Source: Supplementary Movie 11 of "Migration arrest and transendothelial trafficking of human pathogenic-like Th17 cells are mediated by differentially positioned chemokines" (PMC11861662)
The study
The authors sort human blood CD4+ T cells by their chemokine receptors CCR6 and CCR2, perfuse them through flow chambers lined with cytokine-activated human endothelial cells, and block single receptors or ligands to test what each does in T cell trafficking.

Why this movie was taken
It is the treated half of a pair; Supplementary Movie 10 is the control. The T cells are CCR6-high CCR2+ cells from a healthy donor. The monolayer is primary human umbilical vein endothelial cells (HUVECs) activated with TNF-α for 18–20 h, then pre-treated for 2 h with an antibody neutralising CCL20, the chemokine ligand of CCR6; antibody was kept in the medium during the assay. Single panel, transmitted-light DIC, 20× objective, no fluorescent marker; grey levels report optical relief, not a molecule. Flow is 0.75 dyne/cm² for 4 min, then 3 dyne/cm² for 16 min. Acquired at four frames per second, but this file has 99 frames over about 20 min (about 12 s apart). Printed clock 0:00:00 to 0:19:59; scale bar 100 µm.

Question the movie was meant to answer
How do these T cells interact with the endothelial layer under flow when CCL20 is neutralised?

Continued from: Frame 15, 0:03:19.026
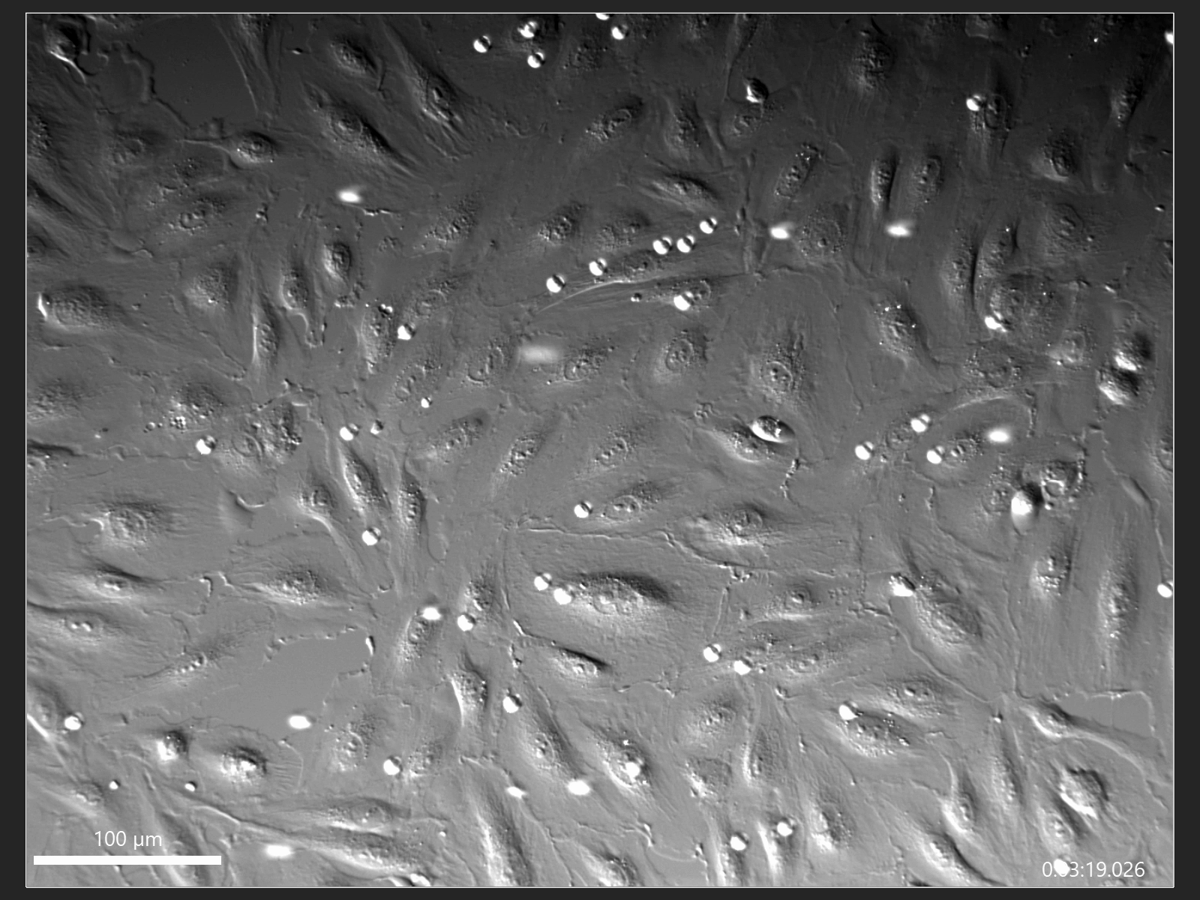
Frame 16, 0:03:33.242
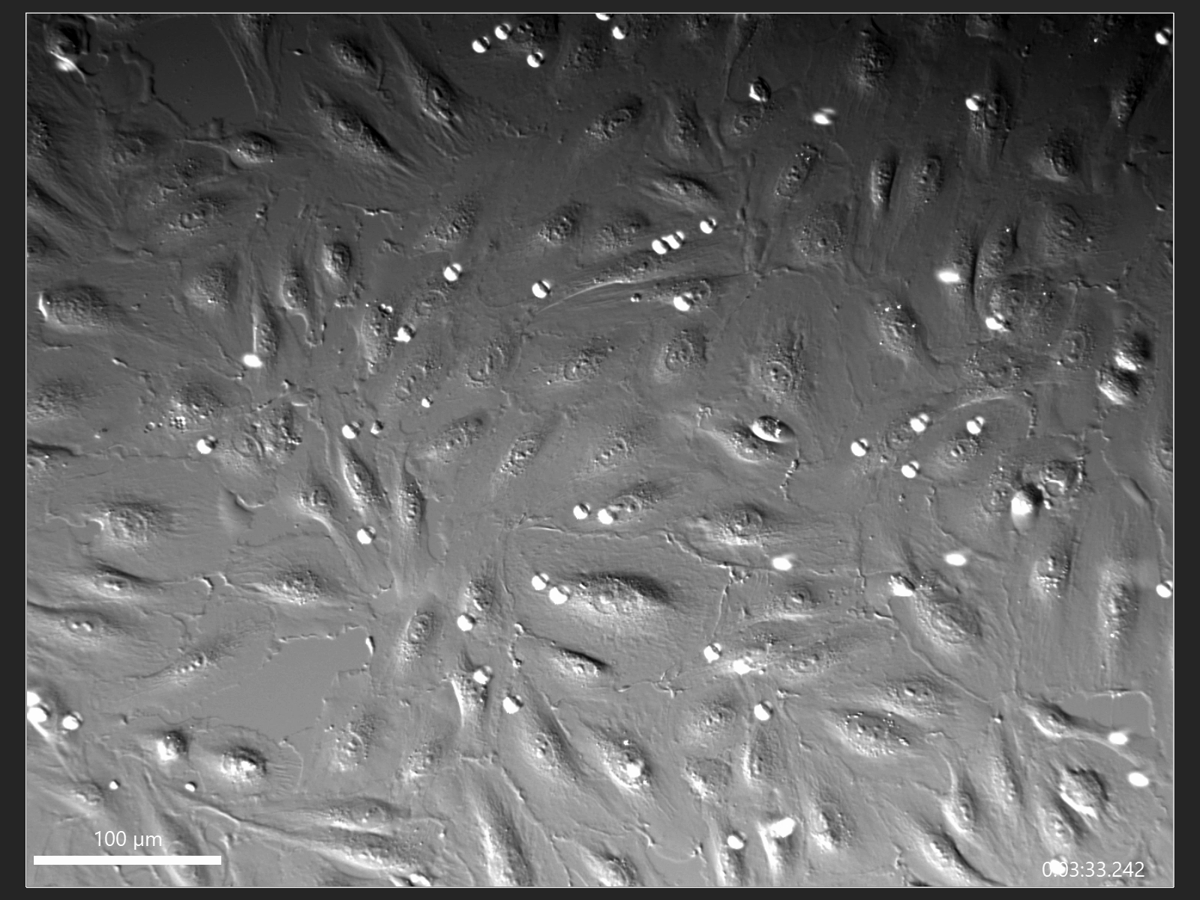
The held population is being maintained at low shear rather than clearly growing. About 18–20 T cells stay within 1–2 µm over this interval, many at sites held earlier. Repeated holding through continuous flow supports integrin-mediated arrest despite CCL20 neutralisation. The trigger, CCR2 or another receptor, remains a guess.

On the slender endothelial cell, the line thins from five T cells to four. The upstream-most holds, while the next creeps about 6 µm into contact with a neighbour that moves only about 2 µm. Here a close pair forms as a slow roller catches up with a held cell, so pairing need not mean capture from the stream. The two downstream cells have changed position too far to match with certainty.

On the right, another T cell probably rolls about 15 µm (1 µm/s) away from an endothelial nucleus while its neighbour holds. Several former attachment sites are empty, and fast, smeared cells still pass. The crawler near the upper edge keeps its polarised shape and moves about 2 µm upstream; all other attached T cells remain rounded, without clear crossing.

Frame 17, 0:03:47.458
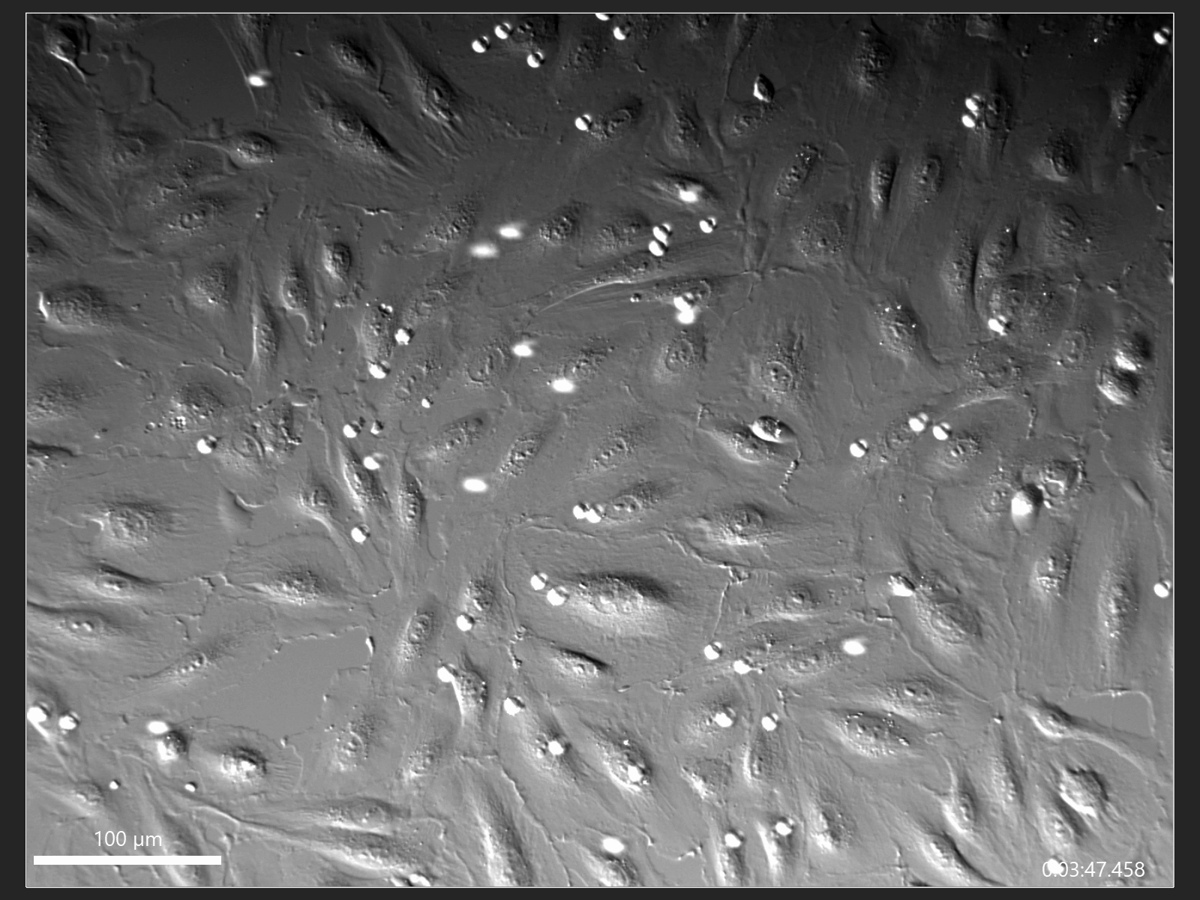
The low-shear phase is ending with a stable held group on top of continuing rolling, so CCL20 neutralisation has not prevented lasting adhesion at this gentle force. Roughly 20 T cells stay within 1–2 µm, many at sites held over several earlier intervals, including both beside the large central endothelial cell.

On the slender endothelial cell, the upstream-most T cell and one member of the touching pair hold. The other probably slips about 7 µm, partly sideways, going from behind its partner to beside it. A held cell may obstruct a slow roller and deflect it, rather than capture it. The two downstream cells have gone. Elsewhere another roller closes about 7 µm onto a held neighbour, while two more probably travel 17–19 µm (1.2–1.3 µm/s).

About ten smeared cells are passing, so supply continues. The crawler near the upper edge has now gone about 14 µm upstream since 1:53, but it is the only T cell clearly spread; the rest are rounded, so holding has rarely led to polarisation at this force. The imminent shear rise will test bond strength.

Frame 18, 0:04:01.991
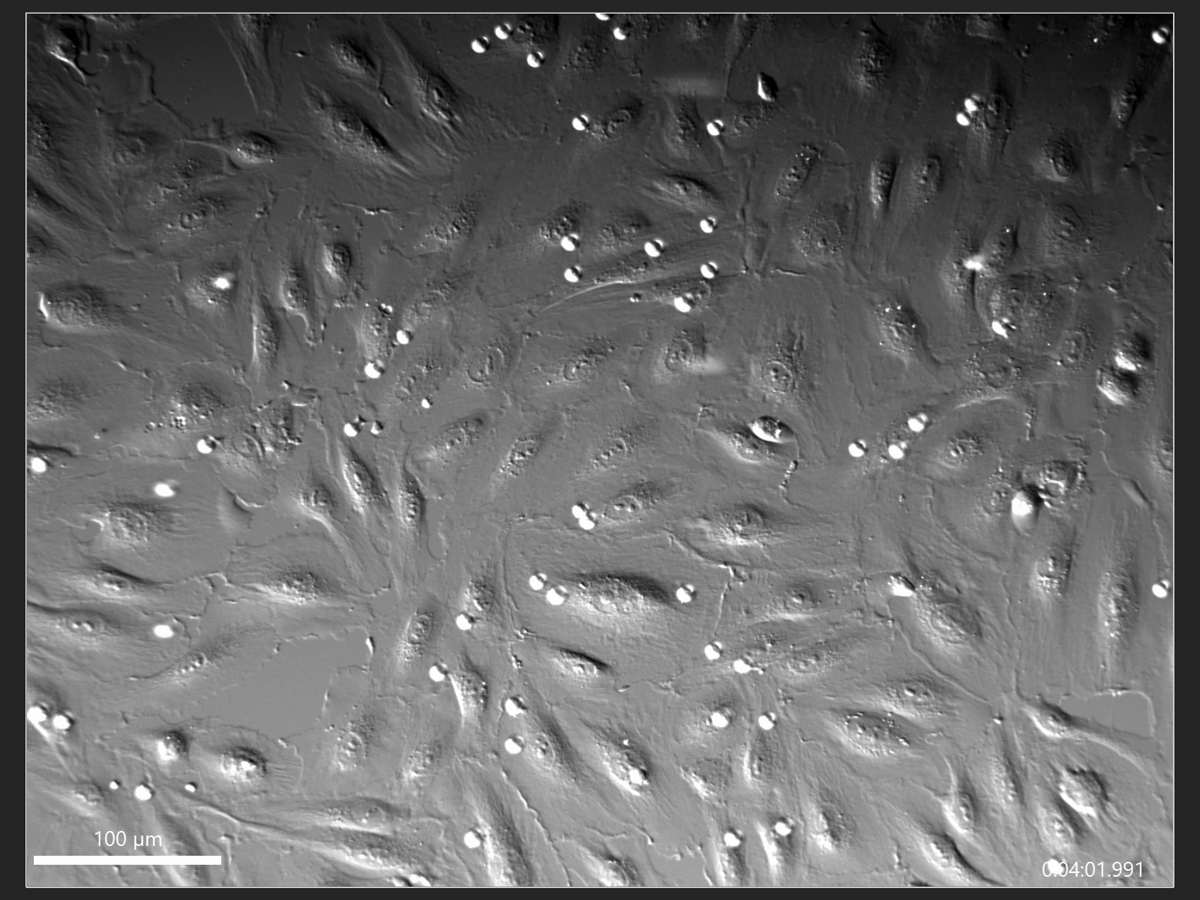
The held T cells have reached the scheduled shear step still in place, but only about 2 s of the interval can fall after it, so this is not yet a test of resistance. About two dozen stay within 1–2 µm, including both beside the large central endothelial cell. Two passing cells leave longer, fainter streaks than before, consistent with faster flow; fast bulk-stream cells could look the same.

Weaker adhesion still turns over. On the slender endothelial cell, the upstream-most T cell holds and the touching pair is down to one member, while two cells now sit near its downstream end; one may be the lost partner. Two cells have left another group of narrow endothelial cells. On the right, one probably rolls about 24 µm (1.7 µm/s) past its neighbour. In another pair, one cell swings about 6 µm around its held partner, again suggesting deflection.

Polarisation before the stronger force is rare: of more than 40 attached cells, only the upstream crawler near the upper edge is clearly spread, and one beside a right-hand endothelial nucleus is tapering. The rest are rounded and none has crossed.

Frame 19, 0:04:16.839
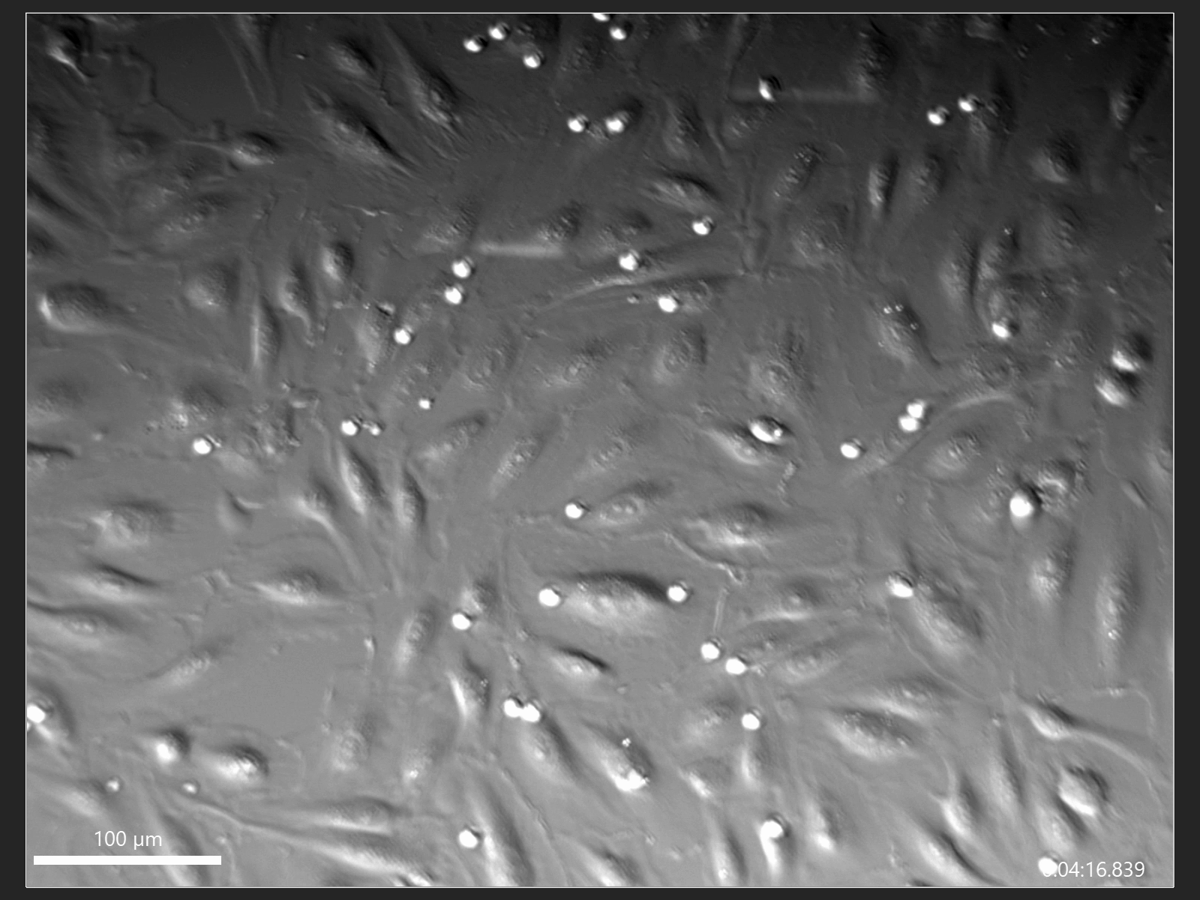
The shear step has now had about 17 s to act. It is stripping weakly bound T cells from the endothelium while a resistant core holds, so much of the low-shear adhesion was only as strong as that gentle force required. Attached cells fall from over 40 to about 35. Passing cells leave much longer streaks, up to about 75 µm, confirming faster flow.

About a dozen stay within 2 µm, suggesting integrin-supported arrest that withstands this force despite CCL20 neutralisation; the trigger remains unproven. Others yield without detaching: the two left beside the large central endothelial cell each creep about 4 µm downstream, and the third has gone. T cells over the slender endothelial cell and its neighbours drop from six to three, two of which slip about 8 and 14 µm. Two cells now about 58 µm farther downstream may be the lost pair, rolling near 4 µm/s, or new arrivals.

The polarised crawler near the upper edge is not dragged back. Other attached cells look rounded, but softer endothelial focus limits judging early flattening or crossing.

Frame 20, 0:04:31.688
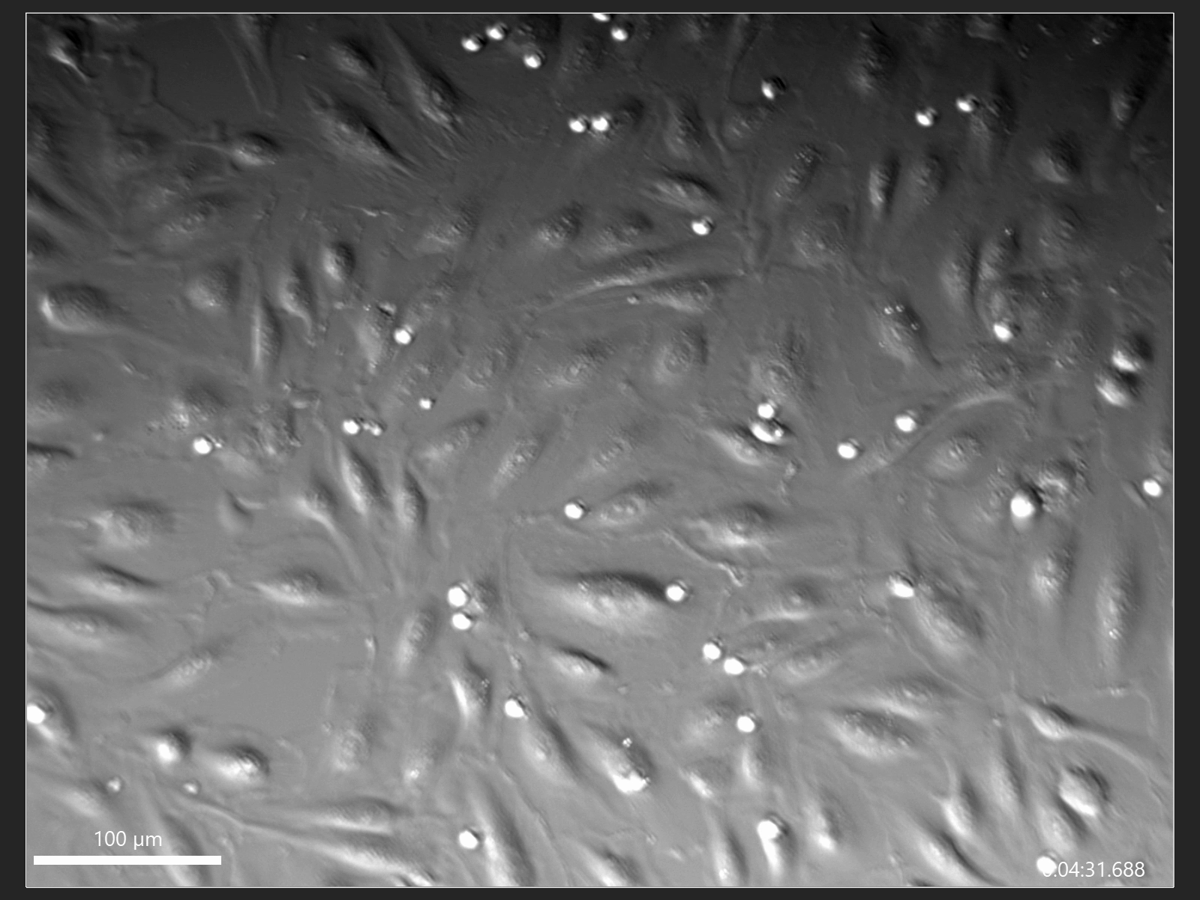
The higher shear is still weeding out the weakly bonded T cells, and what remains is increasingly a shear-resistant core. Seven attached cells have left their sites and three sites are newly occupied, taking the total from about 35 to about 30, while some two dozen stay within 2 µm. Surviving about 30 s at the higher force makes integrin-mediated arrest more likely for these cells, despite CCL20 neutralisation.

Loss falls on cells that were already moving. The two T cells that had slipped over the slender endothelial cell are gone, as is the pair downstream of it, while their non-slipping neighbour holds. Its local surface therefore slows T cells without reliably arresting them.

One T cell beside the large central endothelial cell, which had crept, now holds. The other has left, perhaps rolling about 49 µm (3.3 µm/s) to beside a held cell. Elsewhere a roller closes about 8 µm onto its held partner. The polarised T cell near the upper edge inches 1–2 µm upstream, so its adhesion still supports locomotion against four times the force. No other is clearly flattened, and none has crossed.

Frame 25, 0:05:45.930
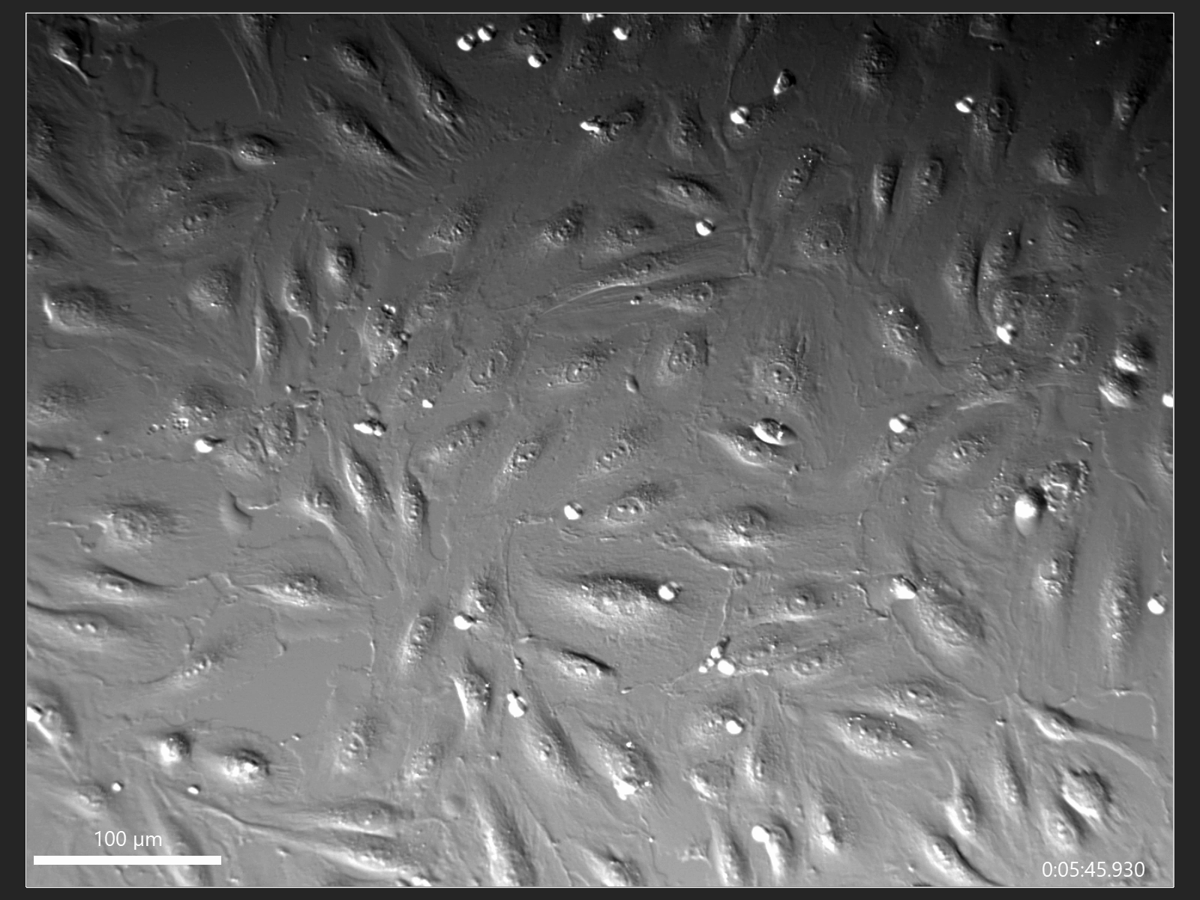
The resistant T cells are moving from simple holding towards shape change and crawling, while the higher shear clears most remaining rollers. Attached cells fall from about 30 to about 25, with most losses before 5:16; more than a dozen stay within a few micrometres throughout, now over a minute. Such duration strongly favours integrin-mediated arrest despite CCL20 neutralisation, though what triggers it is unknown.

The T cell near the upper edge that began crawling at low shear goes another 5–6 µm upstream and across the flow, at just under 0.1 µm/s, so the stronger force slows it but does not reverse it. Others now join it in changing shape. A former pair nearby becomes one lower, elongated body: one cell probably left and the other flattened. A rounded T cell among the narrow endothelial cells left of centre also becomes low and irregular. Sharper focus accounts for some of the changed shading, and crossing is not established.

Rolling persists: one T cell releases after 5:01, travels about 90 µm downstream and slows from roughly 2.5 to 1.5 µm/s. Two new cells attach at the upstream side, so capture continues at this force.

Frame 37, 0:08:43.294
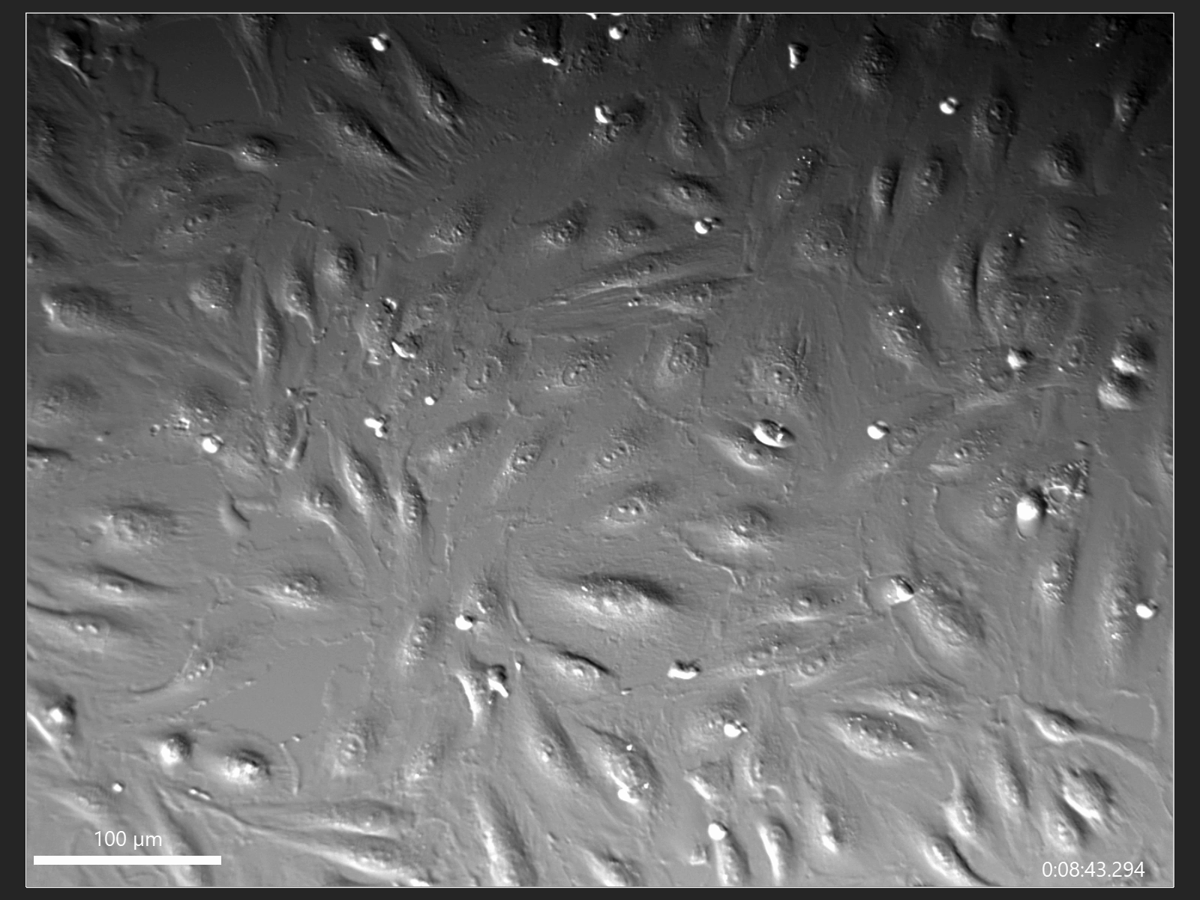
The remaining T cells are dividing between active crawling and late loss of adhesion, so CCL20 neutralisation has not abolished crawling on the endothelium. The upper-edge crawler continues upstream and across the flow, covering about 17 µm at 0.1 µm/s. A second, beside a right-hand endothelial nucleus, moves about 15 µm, mostly across the flow and slightly upstream. Drag cannot explain these paths; actin-driven protrusion on LFA-1–ICAM-1 bonds probably does.

Two others, below the large central endothelial cell, become low and irregular while shifting about 12 µm each, as expected of spreading, polarised cells. All four keep strong surface relief, so crossing is not evident.

Resistance to shear is not permanent. The T cell on the large central endothelial cell creeps at 0.2–0.6 µm/s, then slips about 36 µm in one interval (2.4 µm/s) by 7:44 and is gone by 8:00; its earlier hold was therefore reversible, perhaps through integrin deactivation or a less adhesive patch. Attached cells fall from about 25 to roughly 20.

